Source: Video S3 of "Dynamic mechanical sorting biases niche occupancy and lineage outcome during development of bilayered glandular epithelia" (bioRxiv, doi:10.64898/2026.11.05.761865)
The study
The authors culture embryonic mammary, lacrimal, salivary and prostate tissue outside the body, together with organoids, and use live imaging and genetic or drug perturbations to ask how the outer (basal) and inner (luminal) cell layers of glands are organised during development.

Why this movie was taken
It is one of four basic movies, one per gland, describing the explant culture. A salivary gland bud was dissected from a mouse embryo at embryonic day 13 (E13) and grown with its own mesenchyme on a culture insert at an air-liquid interface. The movie starts after 2 days in culture (E13+2d). No treatment is mentioned and the genotype is not given. It is a single greyscale panel, apparently brightfield as in the matching figure, with no fluorescent marker. Straight seams in the image look like joins between stitched tiles. Scale bar 50 µm as stated in the legend. The file has 38 frames; the interval is not stated for this movie and no clock is printed.

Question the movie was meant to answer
How do the size, shape and arrangement of the epithelium and surrounding tissue behave over time in this culture?

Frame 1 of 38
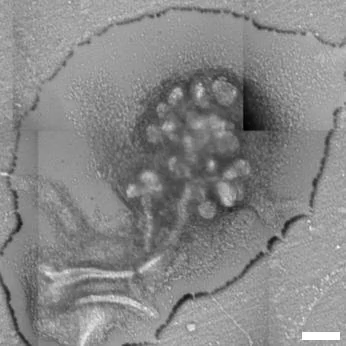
A mouse salivary gland rudiment is branching in culture, its epithelium embedded in its own mesenchyme. From other work, the mesenchyme supplies growth factors such as FGF10 that drive bud growth. Matrix accumulating in clefts, together with strong cell-matrix adhesion and weak cell-cell adhesion in the outer bud layer, splits each bud into daughters. Outer cells contact basement membrane, while inner cells contribute to ducts and lumens. This movie asks how the untreated-looking explant grows and rearranges. Without markers, contrast shows tissue architecture but cannot identify basal or luminal cells.

After two days, the gland is already well branched: some twenty rounded end buds, several paired or lobed as if recently split, crowd within a dense mesenchymal cap. Two stalks run from the buds toward a band of tissue at the base. The longer, thicker one serves the large cluster and is probably the submandibular duct; the thinner one, carrying a few buds, is probably the sublingual duct, since these two glands develop side by side. The bright bands at the base may be oral epithelium or other attached tissue. Around the cap, granular, loosely spaced cells, probably mesenchymal, have spread over the insert. No open lumen can be resolved in the stalks.

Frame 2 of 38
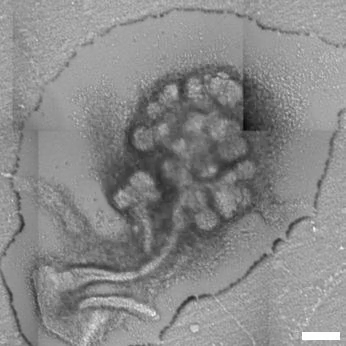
The rudiment spreads out on the insert in one abrupt step as its buds come into focus. The field occupied by epithelium grows by about a quarter, buds at the rim of the cap move outward, and the thinner stalk, straight before, bends as its bud cluster shifts away from the main duct. Settling and flattening probably explain more of so large a step than proliferation does, and the sharper focus itself makes buds look wider, so this is not a measure of growth.

The large bud at the far end of the cap now has a lobed outline, consistent with clefting, although its lobes are still joined and may only have come into focus. Darker mesenchyme outlines the buds more clearly, probably because the stroma is still thick there.

The thicker stalk now runs without a break into the upper bright band at the base. That band is therefore probably the proximal duct, not separate oral epithelium as I suggested earlier. The lower band remains separate, and no lumen can be made out.

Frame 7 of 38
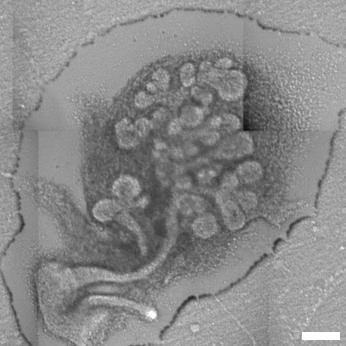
The gland is branching by clefting while its buds spread apart, the epithelial field growing by about two-fifths. In the cluster on the thinner stalk, shallow grooves deepen steadily until a lobed mass becomes two large buds and a small one, joined at narrow necks. The broad bud mass near the base of the cap likewise divides into distinct lobes. Matrix-filled clefts pushing inward probably drive both, though sharper focus as the tissue thins may exaggerate the separation.

Several buds now show a paler, finely radially striped rim around a darker core. This fits an outer layer of columnar cells on basement membrane enclosing less ordered inner cells, but it does not establish basal or luminal identity.

The mesenchyme extends outward with the left-hand buds. It pales between the buds and darkens nearer its outer margin, as expected if the thick cap is thinning while its cells move or multiply outward. The proximal duct looks broader, by growth or flattening, with no clear open lumen.

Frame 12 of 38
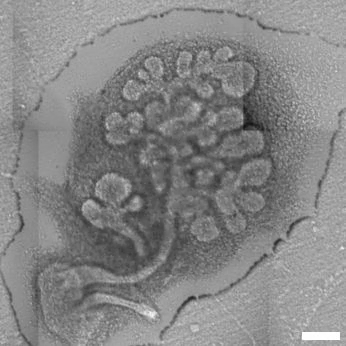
The gland keeps growing mainly at its end buds while clefts divide some of them. At the left edge of the main cluster, a notch in one bud deepens steadily, so that with its neighbour it forms three rounded lobes around a shared centre. On the opposite side, a long bud constricts into a tip and a proximal part. Matrix entering these clefts probably holds the new lobes apart.

Clefting is not synchronous: the largest bud on the thinner stalk widens by about a quarter yet stays round, keeping its striped rim, while its small neighbour swells on a clearer neck. The slender stretch of the main duct hardly widens, so uniform flattening alone cannot explain the bud enlargement; local proliferation is likely.

Beside the upper main duct, an elongated epithelial piece becomes distinct, either growing or coming into focus. The mesenchyme meanwhile spreads beyond the buds and fills much of the notch near the thinner stalk, probably by migration and proliferation.

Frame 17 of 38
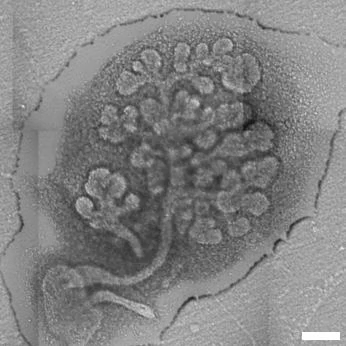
The gland has entered a wave of clefting in which buds that had been enlarging divide. The large bud on the thinner stalk, round until now, first widens, then gains a shallow notch that deepens into a furrow between two main lobes, still joined at their base. The bud beside the lower main duct broadens before splitting in the same way, and a new furrow appears in the outer right-hand bud. The largest distal bud may be folding too, but its apparent furrow lies on an image join, so it is not secure. Widening before clefting fits a model from other work in which the matrix-adherent outer layer expands faster than the interior and folds inward; the cells driving it cannot be identified here.

The trilobed cluster subdivides again into smaller lobes, so its daughters cleft without regaining their parent's size.

Within the cluster, the main duct becomes a clearer central axis with buds on both sides, through elongation or tissue thinning. Its free stretch stays slender, with no resolved lumen. At the base, the sheet into which the duct opens draws in its free edges and begins to round up, and the lower band now meets it.

Mesenchyme reaches the surrounding dark outline, probably the margin of a liquid film, at the top and keeps advancing on the left.

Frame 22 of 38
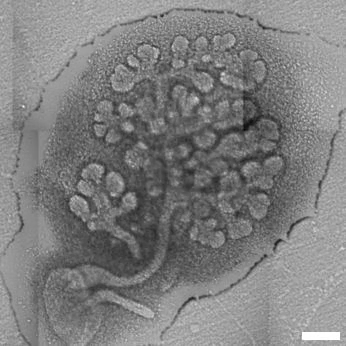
The gland is now clefting faster than its buds regain size, so growing epithelium is parcelled into more, smaller end buds. On the thinner stalk, the furrow between the two main lobes deepens until they are nearly separate. A second notch then cuts the left-hand lobe, leaving three rounded buds around a pale stalk that is probably becoming their shared duct. The former trilobed cluster opens into a rosette of about six buds, and the largest distal bud and the one beside the lower main duct also divide into about three.

Each division enlarges the surface on which outer cells can meet basement membrane, probably at the expense of interior volume. That fits surface-driven folding, but matrix wedging would look similar.

Mesenchyme still spreads at the upper and left margins. The main duct blurs within the crowded centre, so its earlier clarity may have reflected focus more than tissue thinning. The free duct barely changes, with no resolvable lumen.

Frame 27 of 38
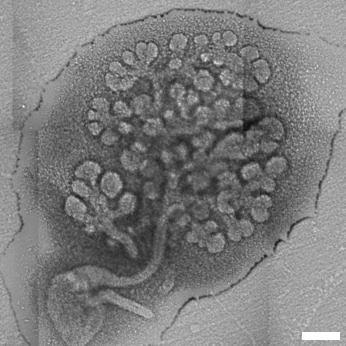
The gland's branches are now out of step: daughters on the thinner stalk are regrowing while buds elsewhere in the cap keep clefting. On that stalk, the separated buds enlarge without dividing, and the pale stem between them lengthens as they move outward. This suggests that proliferation resumes in the tips while their necks become ducts. The uppermost bud instead broadens into a fan with a wide, striped front, the widened shape that earlier preceded a notch here.

Along the far margin, shallow notches become deep clefts that split two neighbouring buds into lobes. Opposite them, a trio rounds up into distinct buds, and two buds nearer the base each divide in two. My statement that clefting outpaces regrowth therefore holds only locally; the timing is probably set within each bud.

Mesenchyme keeps advancing at the left margin. The free main duct changes little in width and still shows no resolvable lumen, so remodelling remains concentrated at the tips.

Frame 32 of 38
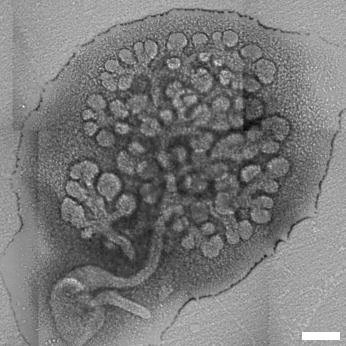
The gland is alternating regrowth and clefting bud by bud. On the upper left margin, the buds that were only notched finish dividing: clefts deepen gradually until one mass becomes three rounded buds around a shared centre, and the neighbouring pair parts more fully. Near the base, a bud below the main cluster gains a shallow notch.

On the thinner stalk, the round bud enlarges, while the right-hand bud sits on a clearer, tube-like neck. Tip growth with neck elongation probably explains this. The other two buds there enlarge and then begin to cleft: the outermost gains a waist, and the uppermost fan, after widening further, is indented on the side facing its stem, setting off the start of a left-hand lobe. So the fan's cleft opens beside its neck rather than on its broad outer front, as if the stroma in the gap below were entering there.

Mesenchyme now extends to the dark outline along most of the left side, leaving a pale gap only near the base, probably by migration with some proliferation. The slender main duct is nearly unchanged, still without a resolvable lumen. At the base, a curved rim sharpens where the proximal duct meets the attached tissue, now a closed oval; it may be a fold or only a focus change.

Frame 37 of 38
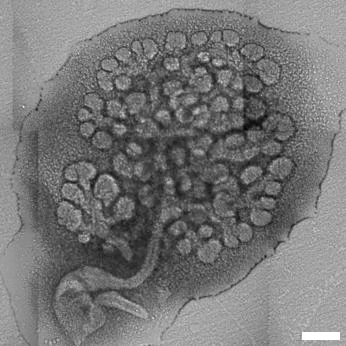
Two buds on the thinner stalk are turning their notches into clefts. In the uppermost fan, the indentation beside the stem extends outward as a narrow seam that marks off a rounded left-hand lobe, and the outermost bud becomes two overlapping lobes, although the boundary between them blurs for a frame or two before returning. The fan widened over several frames before it notched, much as the first large bud on this stalk did, but it clefts at a smaller width, so reaching a fixed width is not the trigger. In other work, cleft progression needs Rho-kinase-driven contraction and fibronectin assembly [PMC3836695]; neither can be seen here.

Along the far right margin, a bilobed bud separates into a small and a larger one. The large right-hand bud and the topmost bud show faint internal seams that come and go between frames, so these are not yet secure clefts. The round bud on the thinner stalk lengthens toward its neck, where a short transverse seam appears, without dividing.

The epithelial rim moves outward while the surrounding dark outline stays nearly fixed, so buds are now filling stroma that has already spread to it. The main duct remains slender, although its base-side stretch is a little broader; the thinner duct dims, probably through focus or overlying mesenchyme.

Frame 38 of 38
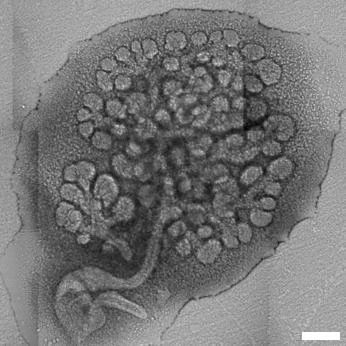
The gland changes little in this last step, as expected if clefts deepen over several frames. The clearest advance is in the outermost bud on the thinner stalk, where a curved seam outlines a rounded inner lobe, although the halves still share a base. The fan's left-hand lobe stays marked off, and the short seam near the neck of the round bud persists; it may be a new boundary or just the neck overlapping the bud.

The topmost bud's midline seam has faded and the markings in the large right-hand bud are softer, so neither has cleft.

Over the movie, the epithelium goes from about twenty visible buds to well over fifty, through local growth and repeated, unsynchronised clefting. The field they occupy roughly triples in area, but most of that spread comes early and then slows, which suggests that flattening contributes at first and local growth later. Mesenchyme spreads first and buds then fill it. The free main duct keeps its length and stays slender, although its base-side half broadens by about half, perhaps partly through focus. Its lumen, and the identities of the outer and inner cells, remain unresolved.

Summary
The salivary rudiment builds a tree by enlarging its end buds and splitting them, while the stalks behind become ducts. At the start (E13+2d, frame 1), about twenty buds crowd in a dense mesenchymal cap. The explant then spreads abruptly into frame 2, probably by settling, and by frame 7 buds are broader and farther apart. Between frames 7 and 22, clefts cut many buds into smaller daughters. By frame 32, daughters on the thinner stalk have regrown on longer necks, and two of them are notching again; the broad fan there has a distinct cleft by about frame 34. At the end, well over fifty buds are visible. Mesenchyme spreads ahead of the buds, occupies most of the surrounding space by frame 22 and reaches the dark outline on most sides by about frame 26. The free main duct bends and keeps its length; its base-side half broadens by about half, with no resolvable lumen.

In other work, mesenchymal growth factors, matrix assembly, contraction and expansion of the outer layer drive this process (PMC5482990, PMC3836695, PMC5954160); none was visible here. The interval is not stated. In the study's five-minute movie of the same gland at the same stage, a cleft takes about four to five hours to form. If clefts form as fast here, this movie spans roughly a day or more, which is only a guess.

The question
The movie answers the question partly. The arrangement is clear: buds multiply by unsynchronised clefting, stay connected through stalks, and move outward into mesenchyme that spread first (frames 1, 7, 22 and 38). The epithelial field roughly doubles in width and triples in area, fastest before frame 12 and slowing after. Bud shape cycles between rounded, broadened and lobed, as in the thinner-stalk cluster in frames 7, 22 and 32.

Size is less certain, because flattening and focus contribute and buds overlap centrally. The stated 50 µm bar would make rim buds only about 20 to 40 µm across, whereas lobes in the study's fluorescence movie of this gland are near 75 µm or more, so the bar is probably wrong and I trust ratios only. That movie also shows a single row of Hes1-low cells around a Hes1-high core, folding inward at clefts, which fits the striped rims seen here. In this movie itself, basal and luminal layers, lumens and proliferation are not shown.

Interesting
1. Outer buds seem to remain within about a twofold range of widths despite repeated division (frames 7 to 38). Growth and clefting may be coupled, but the fan notches at about three-quarters of the width at which the first large bud on its stalk did, which argues against a simple size threshold. Confidence is moderate. Three-dimensional membrane imaging with lineage tracking could relate volume to cleft onset.

2. Tissue at the base draws inward and rounds into a closed oval, joined by both the main duct and the lower band, while the buds expand (frames 7, 17, 22 and 38). The movement is fairly certain; contraction or healing of a cut edge of oral epithelium is a guess. E-cadherin staining, laser cuts and local myosin inhibition would test this.

3. Mesenchyme spreads up to a dark outline already present in frame 1, and the buds follow. The outline hardly moves and is probably the margin of a liquid film, which may confine spreading. In the study's lacrimal movie, mesenchyme also spreads ahead of buds with no such outline in view, so the outline is not needed for the spreading itself. Confidence is low to moderate. Varying the film's area and tracking labelled mesenchyme would show whether confinement alters branching.

